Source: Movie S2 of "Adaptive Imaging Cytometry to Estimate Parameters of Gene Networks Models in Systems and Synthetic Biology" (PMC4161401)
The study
The authors built GenoSIGHT, a microscope control system that analyses images as they are recorded and uses the measurements to change growth medium and imaging settings during the experiment. They test it on budding yeast (Saccharomyces cerevisiae) in a microfluidic chamber.

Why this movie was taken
It is an example field of view from an experiment with two galactose exposures. The cells carry a genomic Venus yellow fluorescent protein gene under the GAL1 promoter, which galactose induces and glucose represses. Cells were grown overnight in glucose; medium was then switched automatically: glucose (Glu), galactose (Gal), glucose, galactose (each 2% in synthetic complete medium). Single panel: phase contrast in grey, with Venus apparently overlaid in yellow. Wide-field, 63x objective. The stated interval was about 4.6 min, shortened to 3.4 min for the later phases; use the printed clock (minutes from start of imaging, 0 to 1038.4) and printed medium label. Scale bar 10 µm.

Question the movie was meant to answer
How does Venus fluorescence in individual cells behave over time as the medium changes, and how do the two galactose exposures compare?

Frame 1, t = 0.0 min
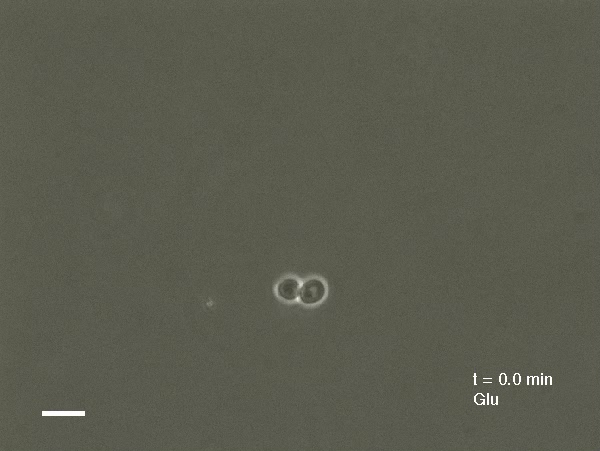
The GAL switch of these two budding yeast is held off by glucose, and neither shows Venus above the faint, uniform background, as expected after a night in this sugar. They are joined at a narrow neck, one slightly smaller, so they are probably a mother with a large bud or a newly divided pair; phase contrast cannot show whether cytokinesis is complete. The paler round area in the larger cell is probably its vacuole.

From other work, glucose represses GAL1 in layers: Mig1 recruits the Tup1–Cyc8 corepressor, Gal4 levels are kept low, and galactose uptake through Gal2 is limited. Gal80 also masks Gal4's activation domain. Once glucose is gone, galactose-bound Gal3 sequesters Gal80, freeing Gal4 to drive transcription, here of Venus. The signal trails the promoter, because repression must lift and Venus must be translated and mature. When glucose returns, synthesis should stop, but a stable Venus would fade mainly as growth and division dilute it.

The alternating media therefore probe how fast the switch turns on and off, how much cells differ, and whether descendants of induced cells respond differently to a second galactose exposure. This pair sets the uninduced baseline and may found the lineage being tracked.

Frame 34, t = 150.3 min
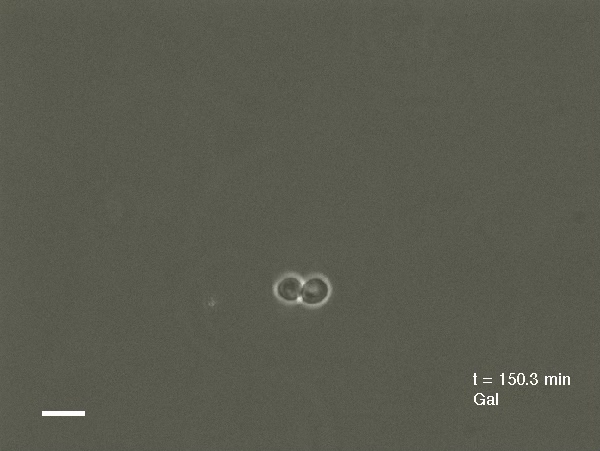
The two cells are in a lag after losing glucose: the label reads galactose by 22.2 min, yet more than two hours later neither shows Venus above background and neither has made a new bud. Growth has nearly stopped, with the pair's outline only about 3–5% larger. In rich glucose, budding yeast typically double in about 90 minutes, so this is a real slowdown.

Other work shows that cells coming from long-term glucose have almost no Gal2 transporter, Gal3 or Gal1–Gal7–Gal10 enzymes, and that they abruptly stop growing when moved to galactose, sometimes for hours (PMC5293160). They must relieve Mig1 repression and build that pathway before galactose can feed them, and low energy probably slows its synthesis. GAL1 may therefore still be off, or transcribing too little Venus to see at this display scale. Stress from loading could also contribute.

The larger cell's pale interior area changes in sharpness, consistent with vacuole remodelling or a small focus shift. The cells remain attached, so completion of division is still undecided.

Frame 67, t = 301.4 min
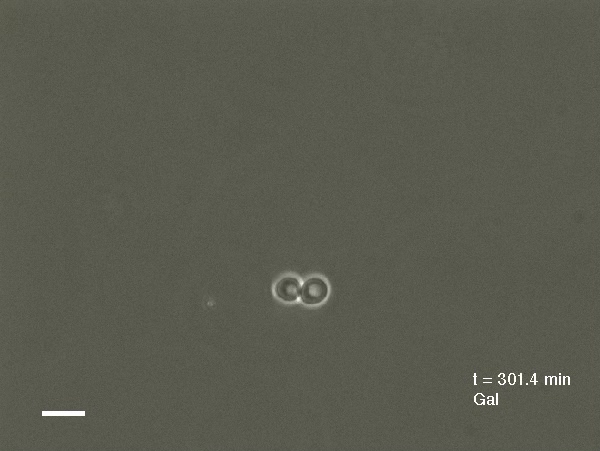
Both cells remain in the glucose-to-galactose lag, now about 280 minutes after the label changed, with no bud and no Venus above background. They swell very slowly, the pair's outline gaining only about 5% since 150 minutes. Such a long delay means they still have little usable energy, or cannot yet use galactose. In other work, lags of several hours after glucose are common and vary widely between cells, and roughly half of the cells may never recover (PMC6212832).

The cells have not been inert, however. The larger cell's pale area has become a compact, well-defined round body, and a similar one emerges in the smaller cell from about 228 minutes and persists. These are probably vacuoles, paler in phase contrast because they are less dense than the cytoplasm. Starved yeast often fuse vacuole lobes into one, and their vacuoles swell from about 25% to 40% of cell volume after acute glucose loss (PMC4811765), which would fit, though a slow focus drift could add to the contrast. The intact outlines and dark cytoplasm argue against lysis but do not prove that the cells can resume growth.

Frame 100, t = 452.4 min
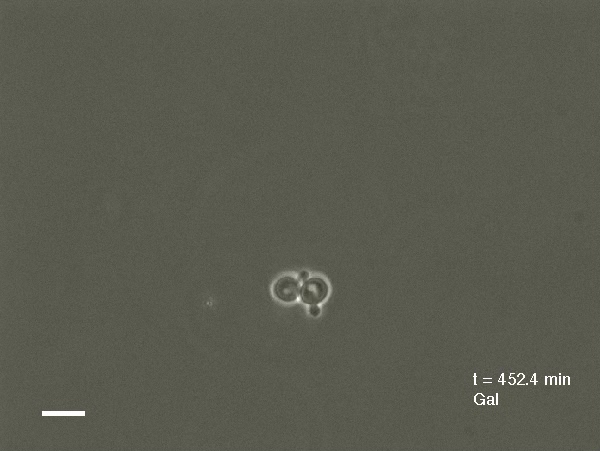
The lag is ending: both cells probably re-enter the division cycle, more than 400 minutes after the label changed to galactose. Two buds, roughly 2–3 µm across, are present at 452.4 min. One grows from the larger cell's free side and is already visible by about 434 min; the other, in the cleft between the cells, is seen by about 448 min, although defocus before then could have hidden it. Since a yeast cell normally makes one bud at a time, each cell probably made one, which would mean the original pair had already divided. Their near-synchrony suggests both had waited in G1 until they had enough energy and biosynthetic capacity to pass Start.

The pale vacuole in the larger cell has also become irregular, consistent with remodelling as growth resumes.

Venus is still not visible above background. In single-cell studies of this shift, only cells that induce GAL genes resume growth, and GAL1 rises before growth does (PMC6212832). The cells have therefore probably begun to use galactose, with the reporter below this display scale, but stored reserves or other nutrients could also support budding. Budding alone does not show that GAL1 is on.

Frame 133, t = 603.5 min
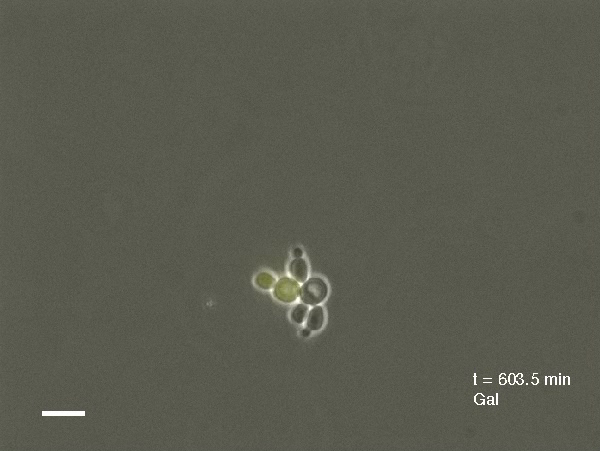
GAL1 has switched on strongly in only one lineage. The smaller founder shows no Venus at 553.1 min, becomes faintly fluorescent at about 567–571 min and is clearly brighter by 603.5 min, along with its new bud. The bud probably receives Venus, and GAL regulators, through the open neck. The larger founder and the other progeny show nothing beyond out-of-focus glow, despite sharing the medium.

All the cells are nevertheless growing. The first two buds enlarged, each founder began another bud about 100–120 minutes after its first, and both first daughters now appear to carry small buds of their own. The smaller founder's probable first daughter is dark, suggesting it separated before much Venus accumulated.

Such an abrupt rise in a single lineage fits the GAL feedback loops described elsewhere: cells starting with almost no Gal3 or Gal1 escape after long, variable delays (PMC5293160), and chance differences in those proteins or in Gal2 can tip a cell over. The dark cells' growth is harder to explain. In that study only cells that began GAL induction resumed growth, so sub-threshold GAL expression is likely here, but residual glucose or other nutrients cannot be excluded.

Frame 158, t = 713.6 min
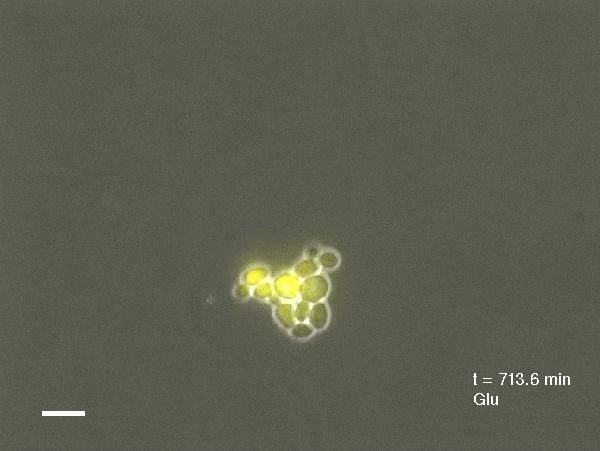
GAL1 is now on across the whole microcolony, but lineages switched on at different times. The smaller founder and its attached second daughter brighten steadily from 603.5 min. The larger founder and its probable second daughter become faintly fluorescent between about 658 and 681 min, and the remaining cells follow by about 690–714 min. Some glow near the bright pair is out-of-focus light, but Venus also fills the more distant cells. The dark cells were therefore later to induce, not locked off. Variation in Gal3, Gal2 or leftover repression probably set each delay, while positive feedback then drove the rise.

The colony grows from about 8 to 13 cell bodies, buds included, while its area doubles only every 190 minutes or so. GAL expression now accompanies sustained but slow division, probably on galactose.

The label changes to glucose only between 704.2 and 707.5 min, so today's high Venus reports the preceding galactose phase. Repression may already have begun, but existing mRNA and maturing Venus could keep the signal rising for a while.

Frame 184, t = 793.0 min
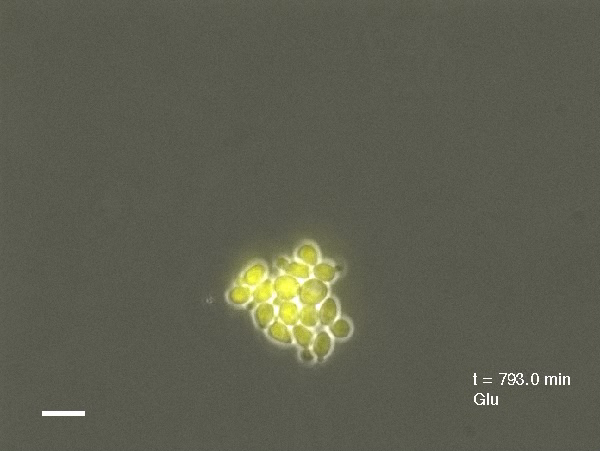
Glucose is probably shutting GAL1 off, but Venus outlasts the promoter. The dimmer, late-inducing cells keep brightening until roughly 744–753 min, about 40–45 minutes after the label change, then most begin to fade, losing around 10–20% by 793 min. Summed over the colony, Venus roughly doubles after the switch and levels off only near 775–790 min, because growth spreads it as it accumulates. Maturation alone could supply much of this: in the study's cycloheximide movie, Venus keeps rising for about an hour after translation is blocked. Remaining mRNA and incomplete medium exchange could add to it. Other work shows that glucose represses GAL1 quickly.

The smaller founder is too bright for the display until about 793 min, so its own change cannot be read, but its second daughter slips by about 15% and the lineages become more alike as the late cells catch up. A bright cell beside the smaller founder, probably its newer daughter, shows inheritance of Venus.

The colony grows from about 13 to 22 cell bodies, so the switch does not visibly stall division. Small new buds at its margin look dim, partly because they are thin, so they do not prove repression.

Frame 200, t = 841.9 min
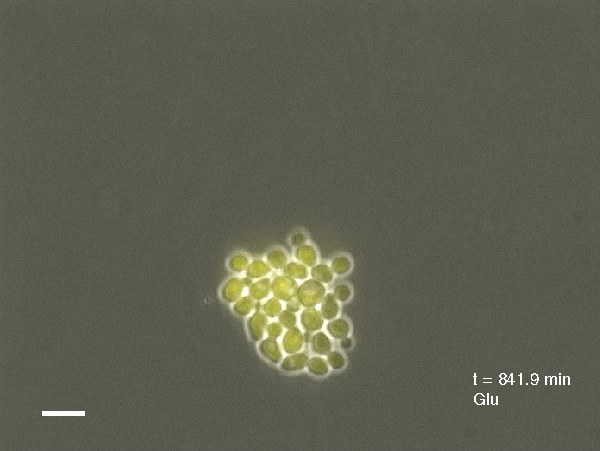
Growth is now diluting Venus across the whole colony, which strengthens the case that glucose has shut GAL1 off. Over these 49 minutes every lineage dims gradually, including the late-inducing cells that had plateaued, and the smaller founder loses most of its remaining excess. Meanwhile the colony grows from about 22 to 32 cell bodies, buds included. Its area doubles in roughly 90 minutes, typical of yeast on glucose.

Buds on the outer cells swell from small dark knobs into cells in about half an hour, and a new bud appears on the outermost cell opposite the founders by about 817–827 min. As the buds thicken they take on Venus close to their mothers' level, probably inherited through the neck.

The colony's summed Venus stays constant to within about 5% while its area rises 1.5-fold, so dilution can account for essentially all the fading, with little net synthesis, degradation or photobleaching. More than two hours into glucose, all the cells still carry Venus, so the next galactose response will start above the original baseline.

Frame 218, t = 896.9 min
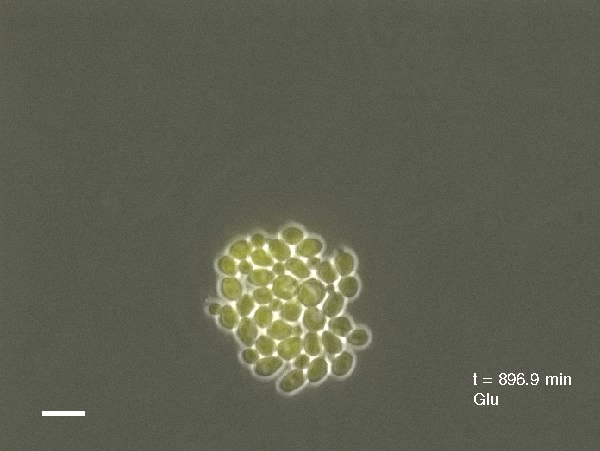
Glucose-fed growth keeps thinning out the Venus left from the first galactose pulse, and nothing suggests GAL1 has restarted. All lineages dim together over these 55 minutes, while the colony grows from about 32 to 44 cell bodies, buds included. That is roughly 1.4-fold, a doubling time near 110–120 minutes, so growth may be slightly slower than before. The colony's summed Venus again barely changes, as expected if dilution accounts for nearly all the loss.

The dark bud near the outer edge of the larger founder's side becomes a small cell pushed outward, while a new bud on the opposite margin appears by about 888 min and enlarges. As the cells grow, they press on one another: the outermost mother–daughter pair swings from standing outward to lying along the colony edge.

The smaller founder no longer stands out strongly, but cells on its side remain slightly brighter than those at the far margin, probably an inherited trace of unequal induction. Every cell still holds some Venus after about three hours in glucose, and may also retain long-lived GAL proteins such as Gal1, which in other studies shorten reinduction.

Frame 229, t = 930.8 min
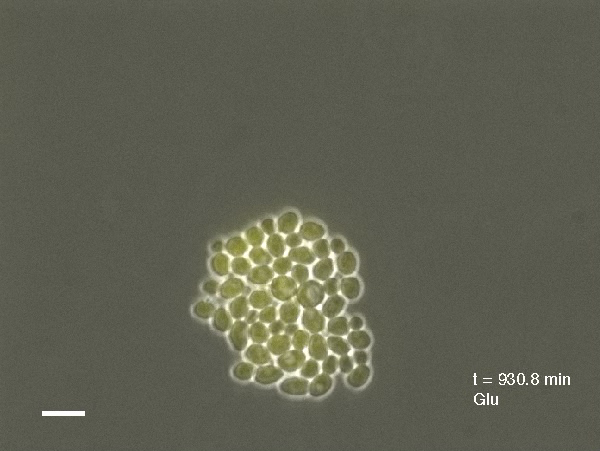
Glucose-fed growth is still thinning out the leftover Venus, with no sign that GAL1 has restarted almost four hours after the label change. All lineages fade slowly together as the colony goes from about 44 to 58 cell bodies, buds included. That 1.3-fold rise in 34 minutes implies a doubling time near 90–100 minutes. The colony's summed Venus still has not fallen, so dilution rather than bleaching or degradation explains the fade.

New buds emerge around the margin at different times: some by about 903–909 min, others by 912–918 min. The cells are therefore not dividing in step, and the founders' early near-synchrony has been lost. The bud that appeared by about 888 min is now close to the size of a small cell.

Expansion from within also swings an outer cell opposite the founders flat against the edge by 924–931 min. The founders remain among the largest cells, as expected of older mothers, and the larger one's pale interior is probably its vacuole. Venus remains throughout the colony, so the next galactose exposure will begin with an inherited signal.

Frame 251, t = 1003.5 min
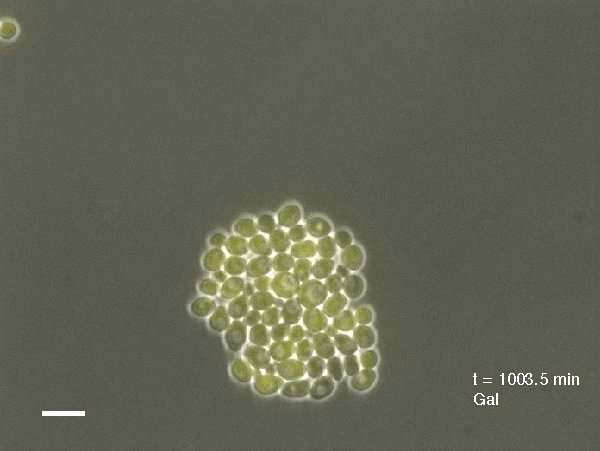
The second galactose exposure turns GAL1 back on within about half an hour in the fastest cells, against roughly nine hours for the first visible Venus. The label changes to galactose between 930.8 and 934.1 min. Every sampled cell then loses about 30% of its Venus signal within ten minutes, while the colony's area grows only some 5%, so dilution cannot be the cause. Acute glucose loss is known to acidify the yeast cytosol, from about pH 7.3 to 6.4 (PMC4811765), which could dim Venus without destroying it; changed exposure would look the same. The signal is then flat until about 954 min. By 957–970 the first responders rise while the dimmest cells keep falling, and by 1003.5 both founders and scattered cells are clearly brighter than neighbours, a divergence exposure cannot explain.

Inherited GAL protein probably speeds reinduction; in other work Gal1, but little Gal3, persists through 12 hours of glucose (PMC5293160). However, these cells also entered galactose growing actively after only about four hours in glucose, so memory is not isolated.

The sugar switch still costs growth: the colony expands by less than 10% and adds few cell bodies. Round pale bodies, probably vacuoles, sharpen in many cells, resembling the first lag. A Venus-positive cell entering by 953.8 min at the field's edge, far from the colony, probably drifted in.

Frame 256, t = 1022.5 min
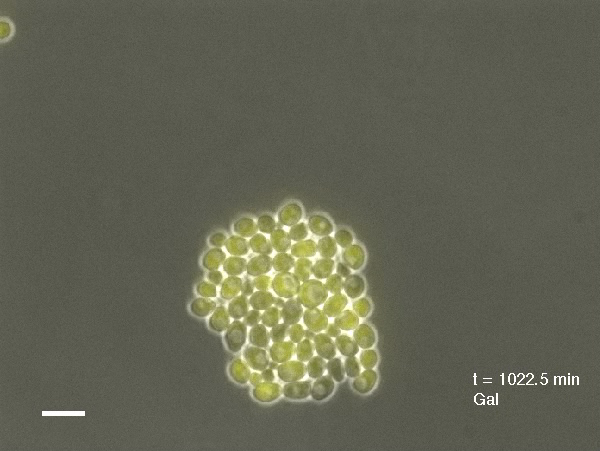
GAL1 stays active in the responding cells, and the difference between them and the slow cells widens. Both founders, the bright cell at the colony's lower edge and several cells along the flank on the larger founder's side gain roughly 30–70% over these 19 minutes. Most intermediate cells rise more modestly. The ranking seen at 1003.5 min largely holds, as expected if early responders keep making Venus while others are still delayed.

A few cells remain dim, including some at the open margin and beside bright neighbours, while the founders brighten deep inside the colony. Poor access to galactose therefore cannot readily explain the mosaic. Nor does residual Venus: how much a cell still held at the switch does not predict how much it gains, so a simple unequal legacy of the first pulse is not supported. Differences in Gal3, Gal2 or energy state are possible. The first exposure suggests the dim cells may simply be late.

Growth remains slow: the colony's area rises about 3%, whereas the earlier glucose pace would have added roughly 15%. One small Venus-positive cell beside the bright lower-edge cell, probably a bud, becomes distinct by about 1011 min and enlarges, so budding has not stopped entirely. With so little dilution, new Venus accumulates efficiently, so part of the rapid rise may reflect slow growth.

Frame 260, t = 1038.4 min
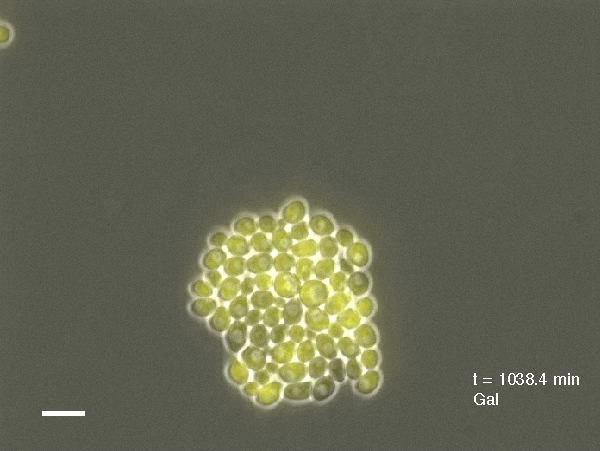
The responding cells are still making Venus about 105 minutes into the second galactose exposure, with GAL1 activity still uneven. Both founders and their neighbours on the larger founder's side now gain most, while the lower-edge cell, the early leader, rises only about 15% and is overtaken by flank cells. A few cells, including one touching the founders and several at the margin, remain dim. The final rise looks somewhat stepwise, and even the dim cells gain about 20–30%, so exposure or glow may contribute; but flank cells gaining up to 45% beside slower neighbours supports real synthesis.

Growth may be recovering: the colony's area expands about 5% in 16 minutes, faster than just after the switch, and the small Venus-positive cell beside the lower-edge cell keeps enlarging, so it is probably a bud.

At this point in the first exposure, the founders were dark and not budding. Reinduction is therefore much faster, but not uniform. Inherited GAL proteins probably help, although residual Venus makes a new rise easier to see and the cells' prior growth differed. The movie ends before showing whether the dim cells catch up, as they did before, or whether Venus reaches a plateau.

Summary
Glucose represses GAL1, while galactose frees Gal4 from Gal80 to drive Venus; protein already made fades by dilution. After the first switch to galactose (label by 22.2 min), two founders stalled for about seven hours. They budded at about 434–448 min while still dark. The smaller founder became Venus-positive at 567–571 min; the larger followed at about 658–681 min, and the whole colony by about 714 min.

Glucose returned between 704.2 and 707.5 min. Late inducers kept brightening until about 744–753 min, and the colony's summed Venus rose until about 775–790 min, probably from maturing Venus, remaining mRNA and incomplete medium exchange. All lineages then dimmed together as the colony grew from about 22 cell bodies at 793 min to 58 at 930.8 min, doubling roughly every 100 minutes. Summed Venus stayed constant to within several per cent, so dilution explains essentially all of this fade.

Galactose returned between 930.8 and 934.1 min. Every sampled cell lost about 30% of its signal within ten minutes, too fast for dilution. Expansion nearly stopped, but Venus rose in the first responders by 957–970 min and clearly by 1003.5 min. By 1038.4 min, bright and dim cells sat side by side.

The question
Partly answered. Venus is delayed and staggered between lineages in the first galactose exposure (567–714 min), overshoots briefly, then fades by dilution in glucose (from about 755 to 930.8 min). In the second exposure it recovers within about half an hour in the fastest cells, against roughly nine hours before, but unevenly (957–1038.4 min). The difference in onset is clear.

Its cause is not: inherited GAL proteins probably help, but these cells had also been growing actively, for only about four hours in glucose. Final levels cannot be compared, because the second exposure ends while Venus is still rising and the brightest cell clipped the display in the first. Residual Venus, possible exposure changes and a single colony also limit quantitative comparison.

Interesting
1. The founders budded about two hours before any Venus was visible. In other single-cell studies, growth resumes only in cells that induce GAL genes, and GAL1 rises first (PMC6212832, PMC5293160), so low GAL expression is likely, but reserves or other nutrients remain possible. Repeating the shift with gal1Δ cells, or without any sugar, would test whether galactose use is needed.

2. At the second shift growth nearly stalled, probable vacuoles sharpened and Venus dropped together in all cells before GAL1 restarted. Acute glucose loss acidifies the cytosol and swells vacuoles in other work (PMC4811765), which could explain the drop; an exposure change could too. Memory may speed transcription more than it restores metabolism. A pH sensor, an ATP sensor and a vacuole dye would separate these.

3. Uniform fading gave way to a mosaic, whereas other studies find reinduction fast and uniform (PMC5293160). Residual Venus at the switch did not predict which cells responded (21 cells), so unequal dilution of the first pulse is an unlikely cause. Gal3, Gal2 or energy state could matter; a founder or age effect is speculative from two cells. Tracking pedigrees with tagged Gal1 or Gal3 over many colonies would test it.

